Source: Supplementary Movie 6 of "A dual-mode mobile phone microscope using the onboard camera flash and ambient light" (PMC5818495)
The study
The authors built a 3D printed clip that holds a second phone camera lens in front of an iPhone 6s camera, and tested it as a microscope on several kinds of sample, using the phone's own flash (brightfield) or ambient light (darkfield).

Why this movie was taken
It is one of several recordings testing the device on live aquatic life. Pond water (Carlton Gardens, Melbourne) was put directly into a glass capillary slide (3 mm wide, 0.3 mm deep) and filmed in brightfield with the flash. No stain or marker is described; contrast comes from the sample itself. The species is not named; zooplankton seen in these samples were 0.05 to 0.3 mm long. Single panel, no labels, clock or scale bar. Frame interval and digital zoom are not stated for this movie. The slide can be moved by hand during filming, so the whole view may shift or tilt. The movie number follows the file caption and order; nothing in the frames confirms it.

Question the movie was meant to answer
Can a live zooplankter be seen with this device, and what, if anything, can be said of its behaviour?

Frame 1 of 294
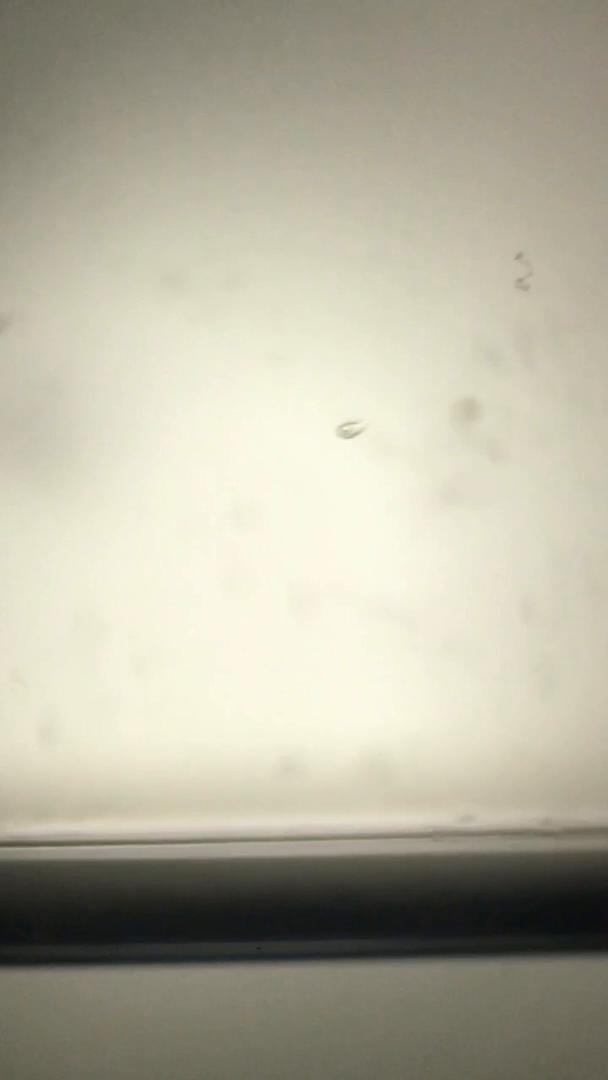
The system is a drop of living pond water held in a glass capillary 0.3 mm deep, where small zooplankters share the water with algae, detritus and shed body parts. Animals and protists in the 0.05 to 0.3 mm range generally swim by beating cilia, as rotifers and ciliates do, or by stroking jointed limbs, as crustacean larvae do. At this size viscosity largely suppresses coasting, so sustained travel needs continuous propulsion. The recording asks whether such an organism can be recognised unstained and whether its movement reveals any behaviour.

At the start, the best candidate is a small, translucent oval body in the open water, with a sharp outline, a pale interior and what look like two short points at one end. Those points could be a rotifer's toes or other appendages, but an empty shell or a folded fragment would look similar, so I would not name it yet. A thin, curled body farther from the wall could be a filament or debris. Faint smudges are probably particles at other depths, and a small body lies beside the capillary wall. One frame cannot show which of these is alive; the test will be movement independent of the surrounding particles and the wall.

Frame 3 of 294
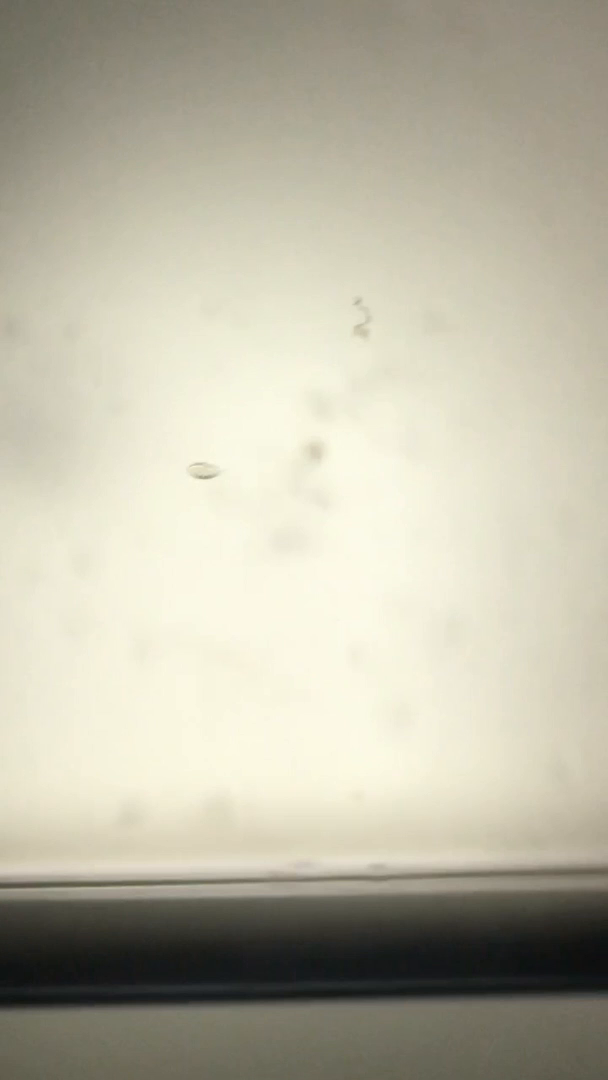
The oval body is turning independently of its surroundings, the first hint that it may be alive. Between these frames it swings from oblique to nearly parallel with the wall, while the wall's tilt barely changes and the curled filament keeps its shape and angle. Its outline changes too: the end that looked open and two-pointed now closes into a smooth, lens-like profile with two tapering ends. The earlier points are therefore less convincing as fixed toes; they may have been the edges of a curved body seen from another side.

Most of its large displacement is shared by the wall, filament and particles, so the slide moved and this is not swimming. What remains is less than a body length, too little to trust given the uneven shifts of particles at other depths. Rolling driven by cilia or limbs would fit, but so would an empty shell tumbling in disturbed water. Continued turning after the slide settles would favour a living swimmer.

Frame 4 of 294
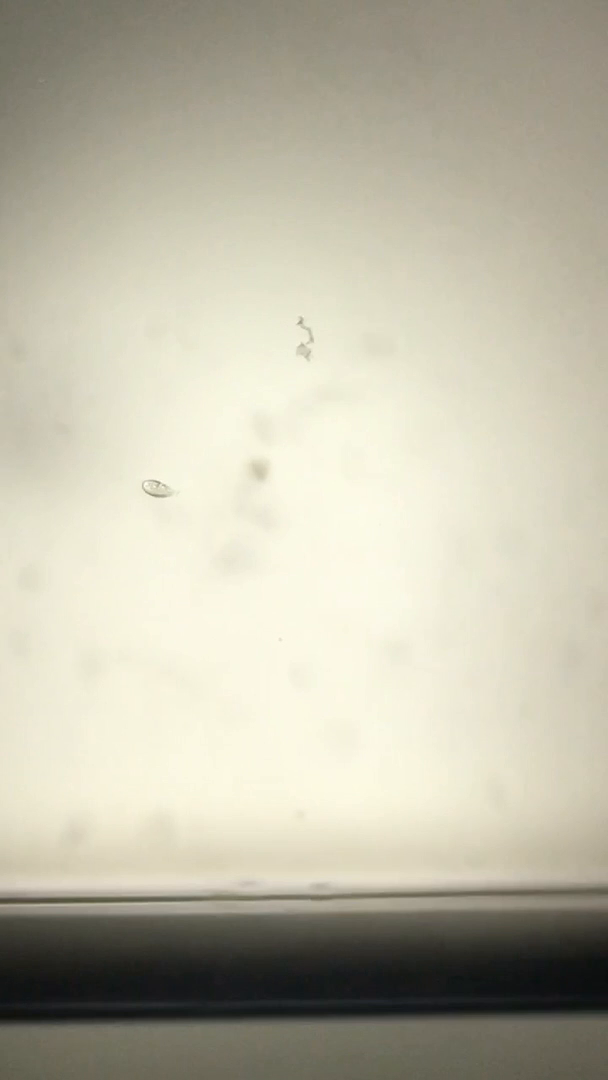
The oval body again moves independently of its surroundings, which strengthens the case that it is a living swimmer. The filament, the particles at several depths and the mark on the wall all shift together with the slide, but the oval lags that shared shift by roughly a quarter to a third of its length. It also tips from nearly parallel to the wall to slightly oblique, while the filament keeps its general orientation. Water disturbed by the moving slide could still turn a loose shell.

Now that the view is less smeared, the body shows one blunt end, a tapering end with a faint projection, and darker detail inside. That is less like an empty shell and would fit a ciliate or a small rotifer. Its small relative displacement is toward the tapering end, so that end may be the front; if so, the projection is not a rotifer's trailing foot or toe. One short step cannot settle which end leads. No cilia are resolved. The filament carries a ragged clump and looks like passive detritus.

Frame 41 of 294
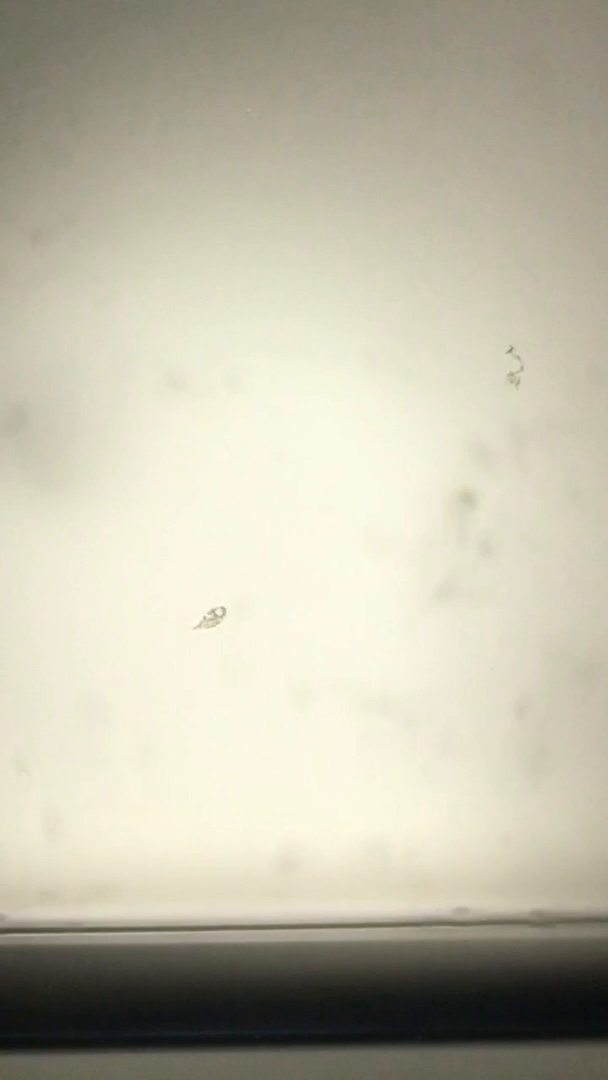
The oval body is alive and swimming: it steers through the water, meeting the test set earlier. For much of the interval the slide is almost still and the filament holds its place, yet the body keeps travelling. It covers roughly seven body lengths relative to the wall and filament. It starts along the wall, swings toward it and on round through about 160 degrees, so that it runs parallel with the wall in the opposite direction; after a long, nearly straight run it finally angles its body toward the wall again. Drifting debris would not change course among stationary particles, and a persistent path requires continuous propulsion at this size.

The tapering end leads throughout and turns with the path, so it is the front. The blunt rear carries a pale rounded area and darker material, perhaps a contractile vacuole, gut or food vacuoles. A small rotifer or a ciliate both still fit, probably driven by cilia too fine to resolve here, although most rotifers carry a broad ciliated crown in front and would be expected to lead with a wider end. Why it turned is unknown; it was still seven to eight body lengths from the wall.

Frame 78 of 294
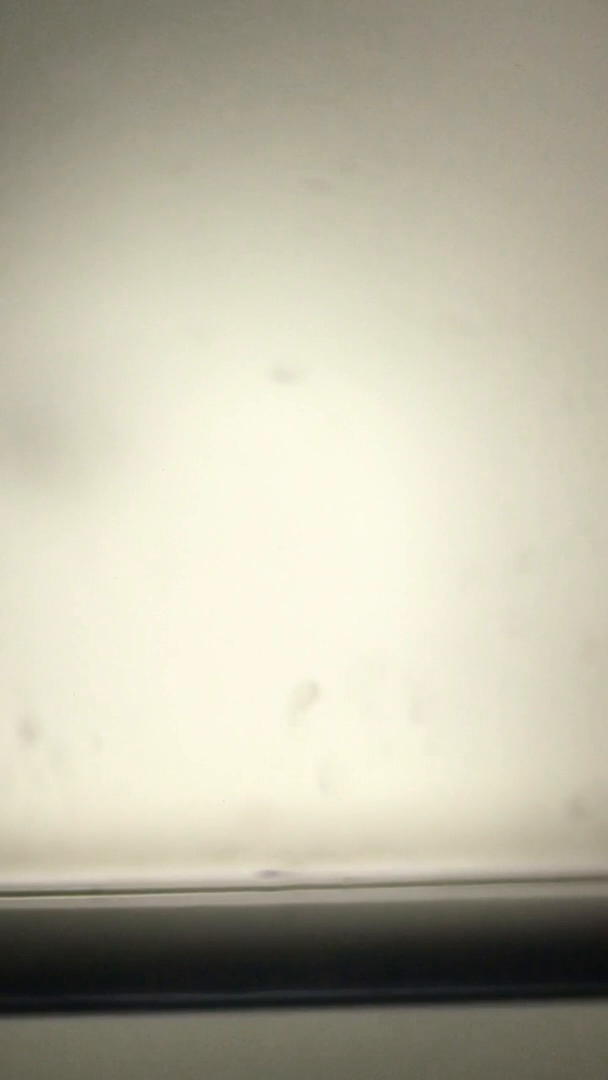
The swimmer turns out of the focal plane, and when it comes back into side view its heading has reversed. It first moves a little over one body length toward the wall, tapering end in front, while its long oval profile shortens to a compact, nearly round outline that is still sharp: probably the body seen end-on, pointing along the depth of the capillary. Sideways progress almost stops there. It then reappears elongated but blurred and heads away from the wall for about half to two-thirds of a body length, so it probably pitched over through the depth. A body drawing itself in could also look round, but would not explain the reversed heading or the lasting blur; the wall edge stays about as sharp, so a change in the animal's depth is likelier than lost focus alone.

From there it curves through about 120 degrees, first along the wall and then toward it, in the opposite sense to its first half-turn. Its turning bias was therefore not fixed as seen from above, which could be because the body turned over or because it changed its steering. The gap to the wall shrinks overall from between seven and eight to about four and a half body lengths, without contact. This is active three-dimensional steering, probably ciliary; whether it moved up or down, and why, is unknown.

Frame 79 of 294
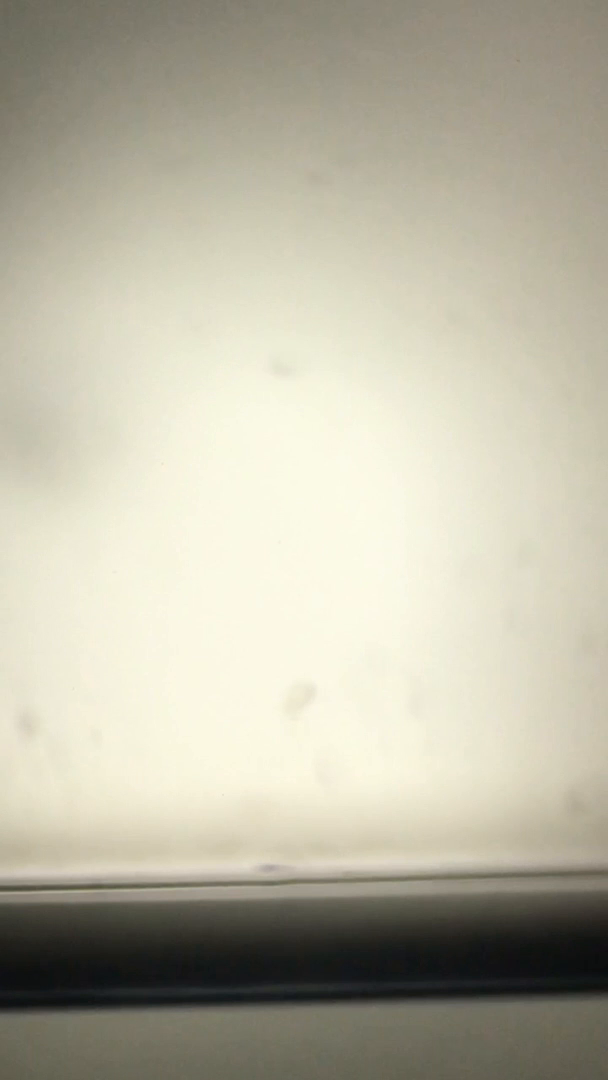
The swimmer keeps moving toward the wall. Over this single frame step, the slide carries the wall mark and the particles at several depths slightly away from the animal's heading, yet the animal moves a little the other way. Measured against the mark, it gains roughly a fifth of a body length, mostly toward the wall, with the narrower end still apparently in front. Because particles at different depths shift by nearly the same amount, parallax is an unlikely explanation, and continued propulsion, probably ciliary, fits best.

Its outline also becomes slightly more compact and more oblique to the wall, and the faint extension at the narrow end is harder to see. A small turn or roll as it swims could do this, but so could contraction or a slight change in blur, so I would not call it a new manoeuvre. It has not touched the wall, and nothing yet shows that it is responding to it.

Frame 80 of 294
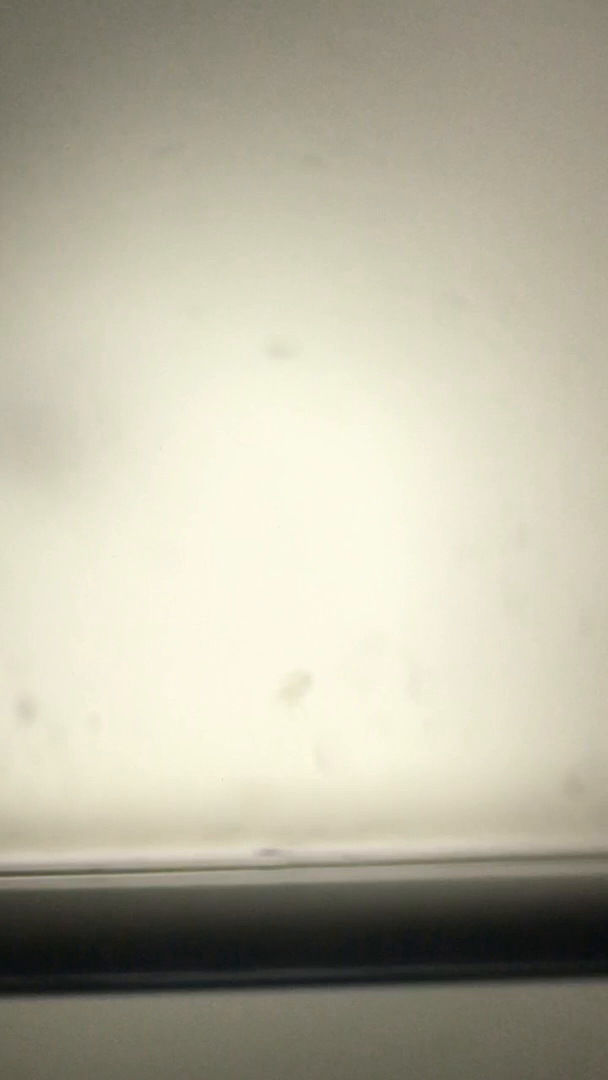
The swimmer probably continues its slow approach to the wall, with no clear change of behaviour. The wall mark and the surrounding particles shift together as the slide moves, while the animal shifts less in that direction. Relative to the mark, it gains only about a tenth of a body length toward the wall. That is close to the measuring limit, but it matches the direction of the previous step and would be expected if propulsion, probably ciliary, has not stopped.

Its body stays oblique to the wall, so no turn is evident. The end nearer the wall now fades into a soft edge, and I cannot confirm from this frame that the narrower end leads. The wall mark is also smeared, so the softer outline need not mean that the animal contracted or changed depth. Several body lengths of water still separate it from the wall, and no avoidance or contact is seen.

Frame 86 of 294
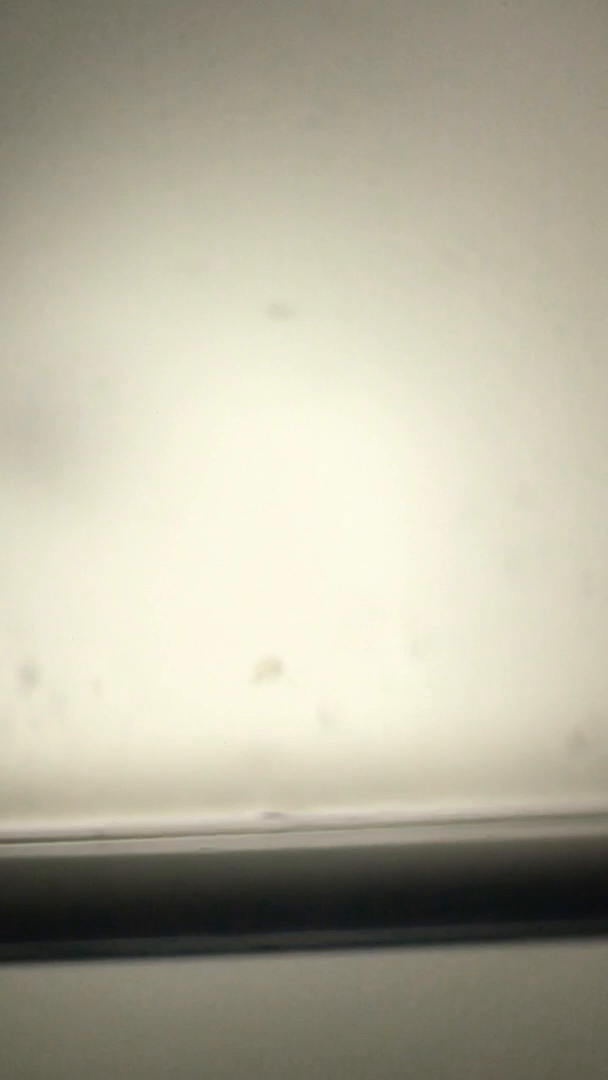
The swimmer has veered into an oblique course, moving slightly more along the wall than toward it. While the wall mark and neighbouring particles drift together with the slide, the animal covers roughly one body length relative to them, slipping past the mark's position along the wall. The gap narrows by about half a body length, leaving three to four. Because the displacement builds steadily in one direction, it settles the doubt left by the last tiny step: propulsion, probably ciliary, is continuing.

The body first swings nearly parallel to the wall, then ends oblique again, shorter and more arched, with dark internal material toward the trailing side. Its narrower end appears to face the direction of travel, though blur makes that tentative. An asymmetric body rolling as it swims would probably present changing profiles like these, and many ciliates and rotifers swim in helices, but flexing or partial contraction could look similar. No full turn of a helix is visible, and the veer alone does not show wall avoidance.

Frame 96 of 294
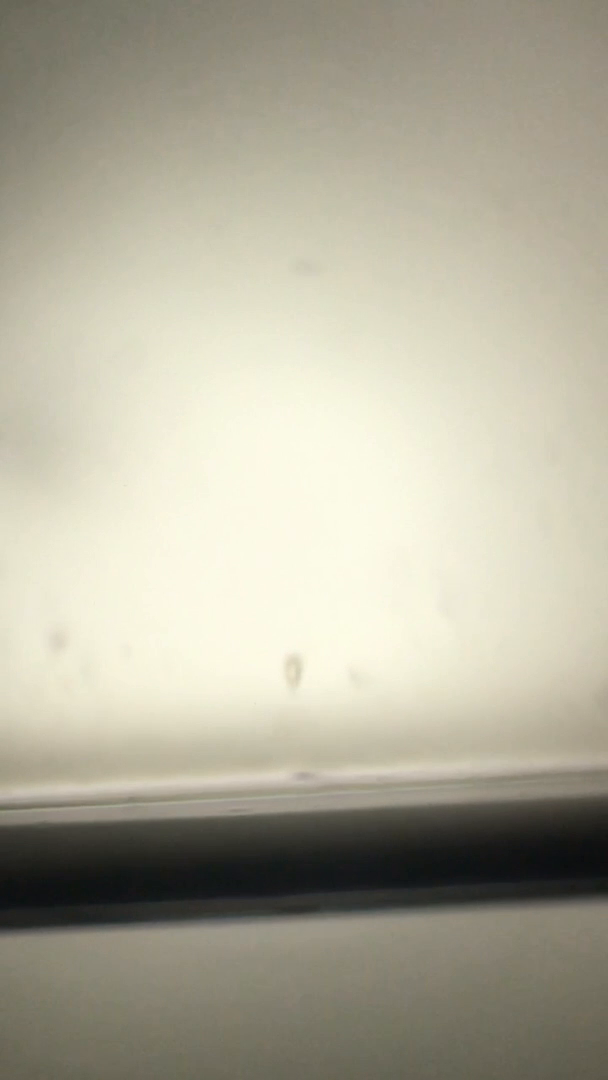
The swimmer steers from its oblique course into a nearly head-on approach to the wall. Its long axis swings steadily through the oblique pose until it lies roughly perpendicular to the wall, while sideways travel almost stops. Measured against the wall mark, it closes about one more body length at a fairly even pace, leaving two and a half to three. Nearby particles shift with the wall, so the animal is advancing relative to them; at this size inertia could not make it lag behind moving water, and propulsion, probably ciliary, fits best.

The narrower end now clearly points along the path, strengthening the view that it is the front. The arched profile has opened into a straight, tapered one with a pale interior, so the earlier shortening was temporary, through rolling, turning or flexing. The pale area could be a vacuole, body cavity or optical effect, and does not separate rotifer from ciliate. The approach shows neither slowing nor avoidance yet.

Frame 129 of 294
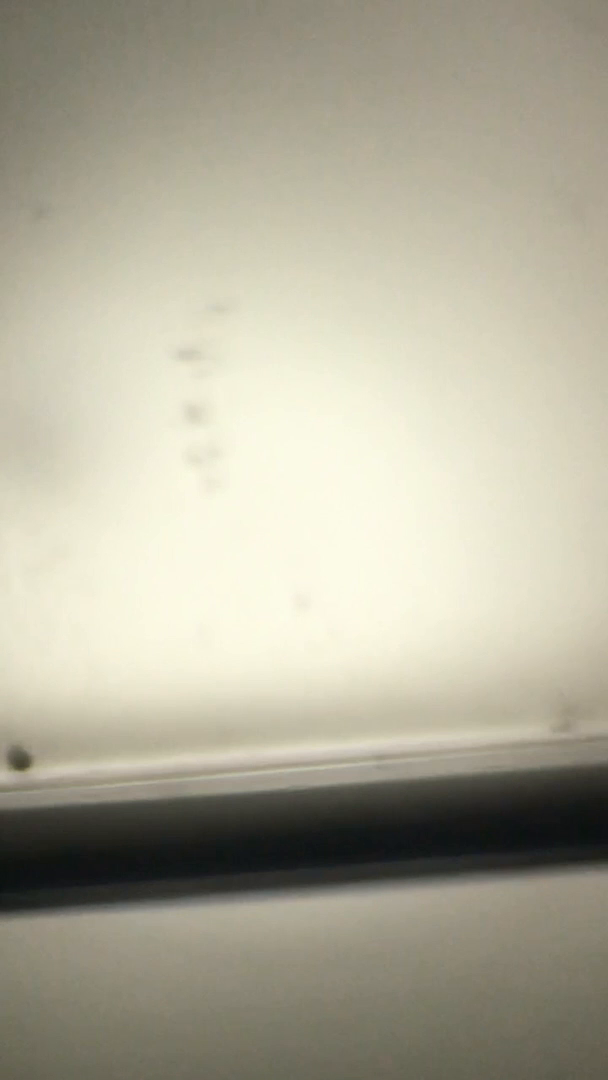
The swimmer reaches the capillary wall and is redirected along it instead of stopping or backing away. It closes most of the remaining gap at a fairly even pace, tilting oblique near the end, until its narrower end overlaps the wall's edge beside the mark. Actual contact cannot be confirmed in this flat view. It then gains roughly one and a half body lengths along the wall relative to the mark, so propulsion, probably ciliary, continues.

At the wall the body first becomes compact, then blurred, probably through turning into the depth of the water, though contraction is also possible. Some ciliates do slide along solid surfaces once they meet them (PMC6284593), but near-wall flow alone can also turn a ciliate smoothly without any sensory response (PMC5832702). No prompt backward escape is seen.

By the end the slide's movement has carried the animal's expected position out of view. The faint smudge remaining there matches the wall mark, not the swimmer. A dark body enters along the wall; whether it is alive is unknown.

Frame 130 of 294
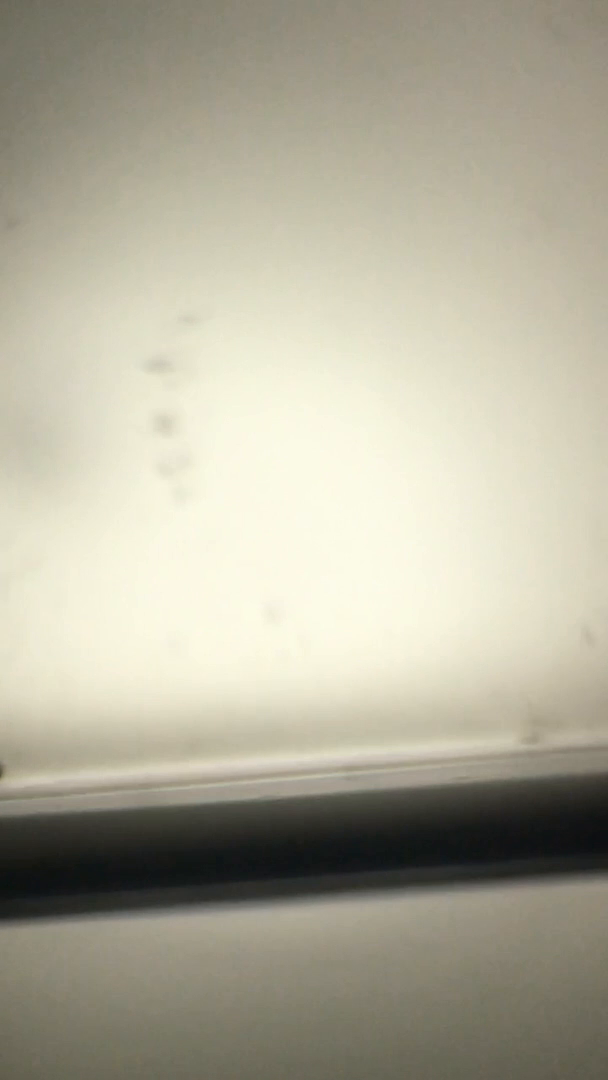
The swimmer is not identifiable in this frame, so this interval says nothing about whether it is still following the wall, has turned away or has stopped. The particles in the water, the wall and the faint mark on it all shift together by about the same amount, as expected when the slide is moved. No body shows independent travel large enough to suggest propulsion.

The dark, rounded body beside the wall is carried almost out of view by the same shift. Its visible edge stays within measuring error of the wall's movement, so this step gives no sign that it is swimming. It could be detritus, an alga or a resting organism, and one step with its outline cut off cannot separate these. A small, thin speck that appears in the water near the opposite side is probably a particle brought in by the slide, because that place was just outside the view before.

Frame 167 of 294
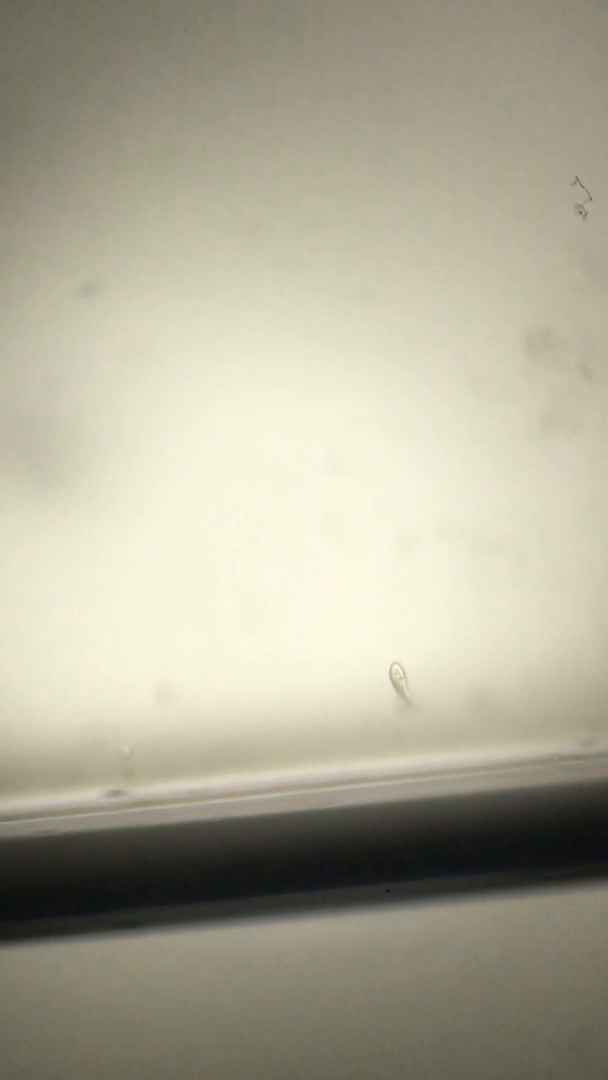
The animal, almost certainly the same one, has left the wall and now swims a tight arc that turns it back. It reappears four to five body lengths farther along the wall than the mark and already about two body lengths off it, still in its earlier direction of travel, first as a blurred spot and then as a sharp, compact one. That distance is what it would have covered at its usual pace while out of view, which supports its identity. It has probably moved through the depth as well, so the earlier redirection did not become lasting wall-following. How it left the wall was not seen.

With the slide moving little once the animal is sharp, it gains a little over a body length away from the wall, then about one and a half along it, then about one obliquely back toward it. From a compact, probably end-on view, the body lengthens and its heading swings through roughly 160 degrees, the narrow end leading throughout while the curled filament stays put. As it emerges, the front looks open, with two fine points around a pale gap; by the end of the arc it shows a single tip. Continuous, probably ciliary, propulsion with asymmetric thrust or a bent body would produce this curve, perhaps part of a helix. One turn cannot separate spontaneous steering from attraction to the wall.

